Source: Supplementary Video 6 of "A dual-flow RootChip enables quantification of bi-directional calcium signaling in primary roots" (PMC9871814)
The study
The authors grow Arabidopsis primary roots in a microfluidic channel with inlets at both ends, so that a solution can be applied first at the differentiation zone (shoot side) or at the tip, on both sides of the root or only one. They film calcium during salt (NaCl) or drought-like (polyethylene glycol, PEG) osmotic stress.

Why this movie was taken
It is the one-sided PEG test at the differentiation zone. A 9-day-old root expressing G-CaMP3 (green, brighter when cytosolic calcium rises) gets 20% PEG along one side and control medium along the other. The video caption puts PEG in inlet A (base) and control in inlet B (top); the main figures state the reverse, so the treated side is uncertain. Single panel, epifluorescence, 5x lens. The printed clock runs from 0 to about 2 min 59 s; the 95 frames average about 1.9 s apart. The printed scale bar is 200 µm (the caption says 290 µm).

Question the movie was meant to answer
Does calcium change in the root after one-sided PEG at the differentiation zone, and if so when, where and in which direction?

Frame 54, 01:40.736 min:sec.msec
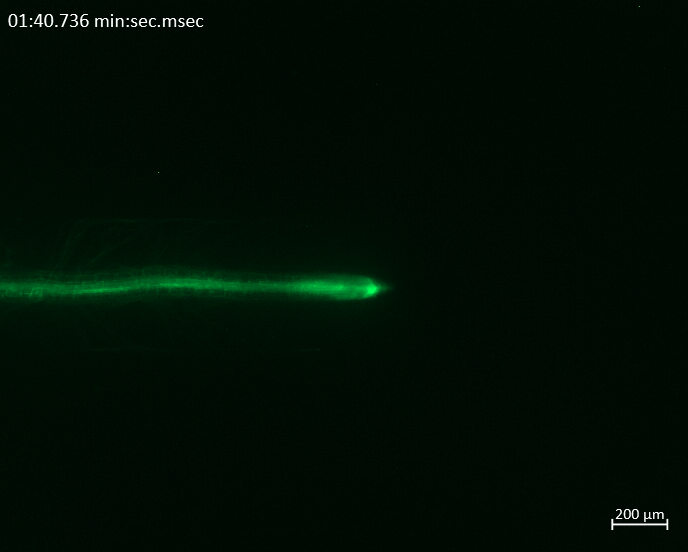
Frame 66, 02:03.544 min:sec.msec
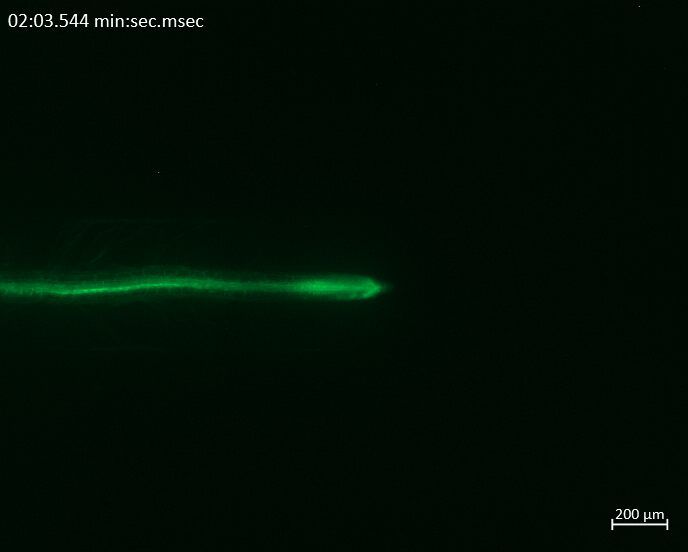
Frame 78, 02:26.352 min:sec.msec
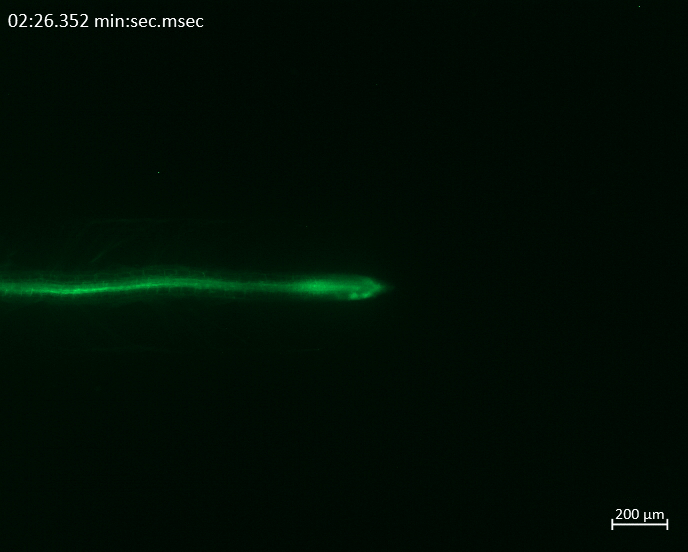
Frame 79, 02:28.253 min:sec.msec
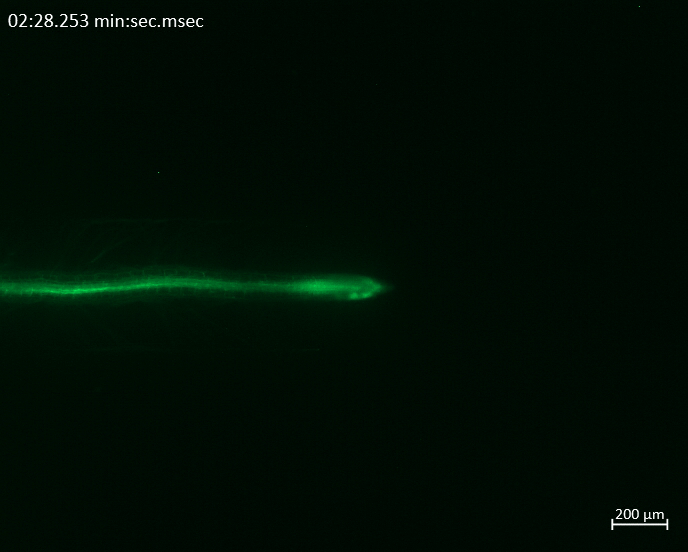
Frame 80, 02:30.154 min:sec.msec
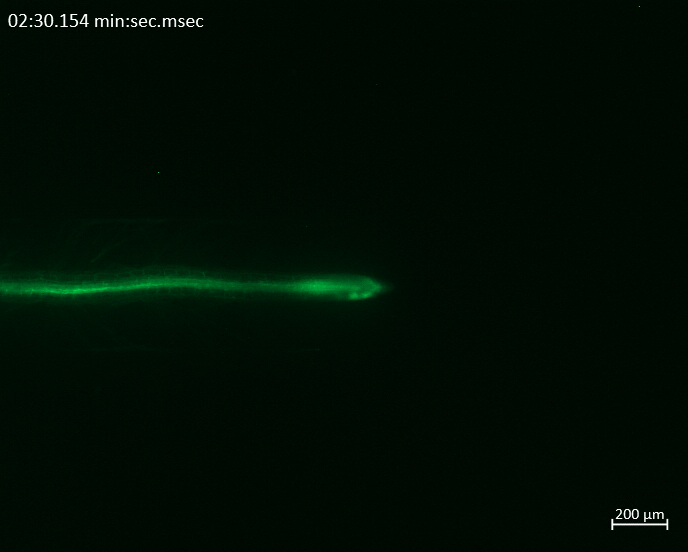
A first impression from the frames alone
Late stele rise whose peak shifts slowly shootward, out of step with the earlier surface response. Seen: after the surface-to-stele-edge response faded (about 55 s), a thin central strand brightens from about 1:29. It forms as two streaks that join. The bend end levels off near 1:56 and fades, while the shootward end keeps rising past 2:26 and holds to the end. By my notes the peak moves about 0.4 mm in about 35 s, roughly 11 µm/s (about 1.45 times more if the caption's scale bar is right). Established: the salt-induced calcium wave reported in Arabidopsis roots is tens of times faster and runs in cortex and endodermis. Inference: this could be a slow relay in vascular or pericycle cells, graded dehydration of older tissue behind its endodermal barriers, or a hydraulic change in the vasculature. The 30 s gap after the outer response suggests a second process and not the tail of the first. A slow focus change toward the midplane is the main rival.

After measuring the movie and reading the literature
Delayed calcium rise in root core moves shootward
In this one root, drought-like PEG on one side brightens a calcium reporter first in the outer cells and 67 to 114 seconds later at the edge of the root core, where the peak drifts slowly towards the shoot, as the source paper already reports at about the same speed.

First, what could not be shown: there is one root of this treatment, no reference channel and no z-stack, so calcium as the cause of the brightness, the cell type and the mechanism are untested.

What is seen is clear. Outer cells on the treated (image-lower) side brighten first, peaking at 38-55 s over most of the differentiation zone, and the signal moves in to the stele edge. It fades. From about 90 s a thin strand on that side of the stele brightens in two stretches that join. An early peak, trough and larger late peak appear in 13 of 16 bins of this band; the three shootward bins lack the trough. The late peak arrives at 112-114 s near the bend and 163-173 s near the frame edge, a fitted 12 µm/s, and the shift survives normalising to total signal. The first reader saw correctly.

Focus is an unlikely cause: width-summed signal rises 1.6-1.9 times and drift is at most 0.15 px. The medium-only root has no two-phase bin in 23 and at most 1.04 times stele change.

Several measurements go against a simple reading. The outer response persisted to 93-99 s at the shootward end. No single speed fits: half-rise gives 7.8 µm/s in one stretch and reverses in another. Outer and stele timing correlate at 0.71 overall, but only 0.20 over x 50-150 and without significance in coarse bins. So neither a relay nor a locally timed inward delay is established.

Generality is limited. Late stele brightening occurs in 4 of 4 other stimulated movies opened, weakly in Video 5, but the two-phase form only in part of Videos 1 and 5 and not in Video 2. Videos 1 and 2 spread tipward. In Video 8, with PEG at the tip, the younger zone fills shootward. None clearly repeats the shootward shift in the differentiation zone, and group means in Supplemental Figure 4 show no clear second late peak.

The source paper already describes this: a secondary longitudinal signal moving rootward and shootward at 11 µm/s, n = 5, through cortical and stele tissue, citing this video. Figure 6C shows the strand at 131 s, and Supplemental Figure 5c the speeds. The reader's 11 µm/s equals the published value. What is left, two foci, a trough and uneven speed, is a detail from one root. I score it low.

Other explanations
1. Focus change (0.05-0.1). For: wide-field; wall-pattern correlation dips mid-movie. Against: width-summed signal rises 1.6-1.9 times, which refocusing should largely conserve; drift at most 0.15 px; wall contrast steady. No z-stack, so a local vertical shift is not excluded.
2. Shrinkage concentrating the sensor (0.05). For: PEG dehydrates. Against: integrated signal rises.
3. Cytosolic pH acting on the sensor (0.1). For: PMC9960406, salt raises stele pH relative to outer layers. Against: that shift took much longer than this movie. Untested here.
4. Tail or scatter of the outer response. Against: trough in 13 of 16 bins, and late peak in the stele band. For: no trough in the 3 most shootward bins, where the phases overlap; open there.
5. Illumination (below 0.05). Only 3-5% flicker, and the stele rises while the elongation zone dims to 0.55-0.67 of its peak.

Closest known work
PMC9871814 (source, opened): nearest; same root, tissue, direction and about the same speed. Left over: the streak starts in two stretches on the treated side, after a trough, with uneven speed.
PMC7503278 (opened, passages): cell-type GCaMP3 lines; salt transients in targeted lines except the endodermis line; no one-sided PEG or shootward stele shift in those passages.
PMC5613247 (opened, passages): sorbitol raises cytosolic calcium in mature root cells; no longitudinal tracking in those passages.
PMC9960406 (opened, passages): salt makes stele more alkaline than outer layers; pH, salt, slower.
PMC10816847 (abstract only): salt-triggered hydraulic and calcium waves from root to shoot in potato.
The papers on the fast salt wave and the first dual-flow RootChip did not come up and were not read.

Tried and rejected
- First crop missed the root; redone on a straightened midline.
- Focus or drift as sole cause.
- One uniform speed.
- 'Surface response over by 55 s'.
- Stele drift simply copying outer timing: weak once the shootward end is left out.
- My first two-phase count for other movies (Video 5 22 of 23) counted falling traces at the window edge; replaced by a stricter test (7 of 23). My earlier statement that Video 5 had only a synchronous rise was too strong.
- Shootward shift as a general feature: onset spreads tipward in Video 2 (16.5 µm/s, r2 0.81) and Video 1 (11.7 µm/s, r2 0.61).

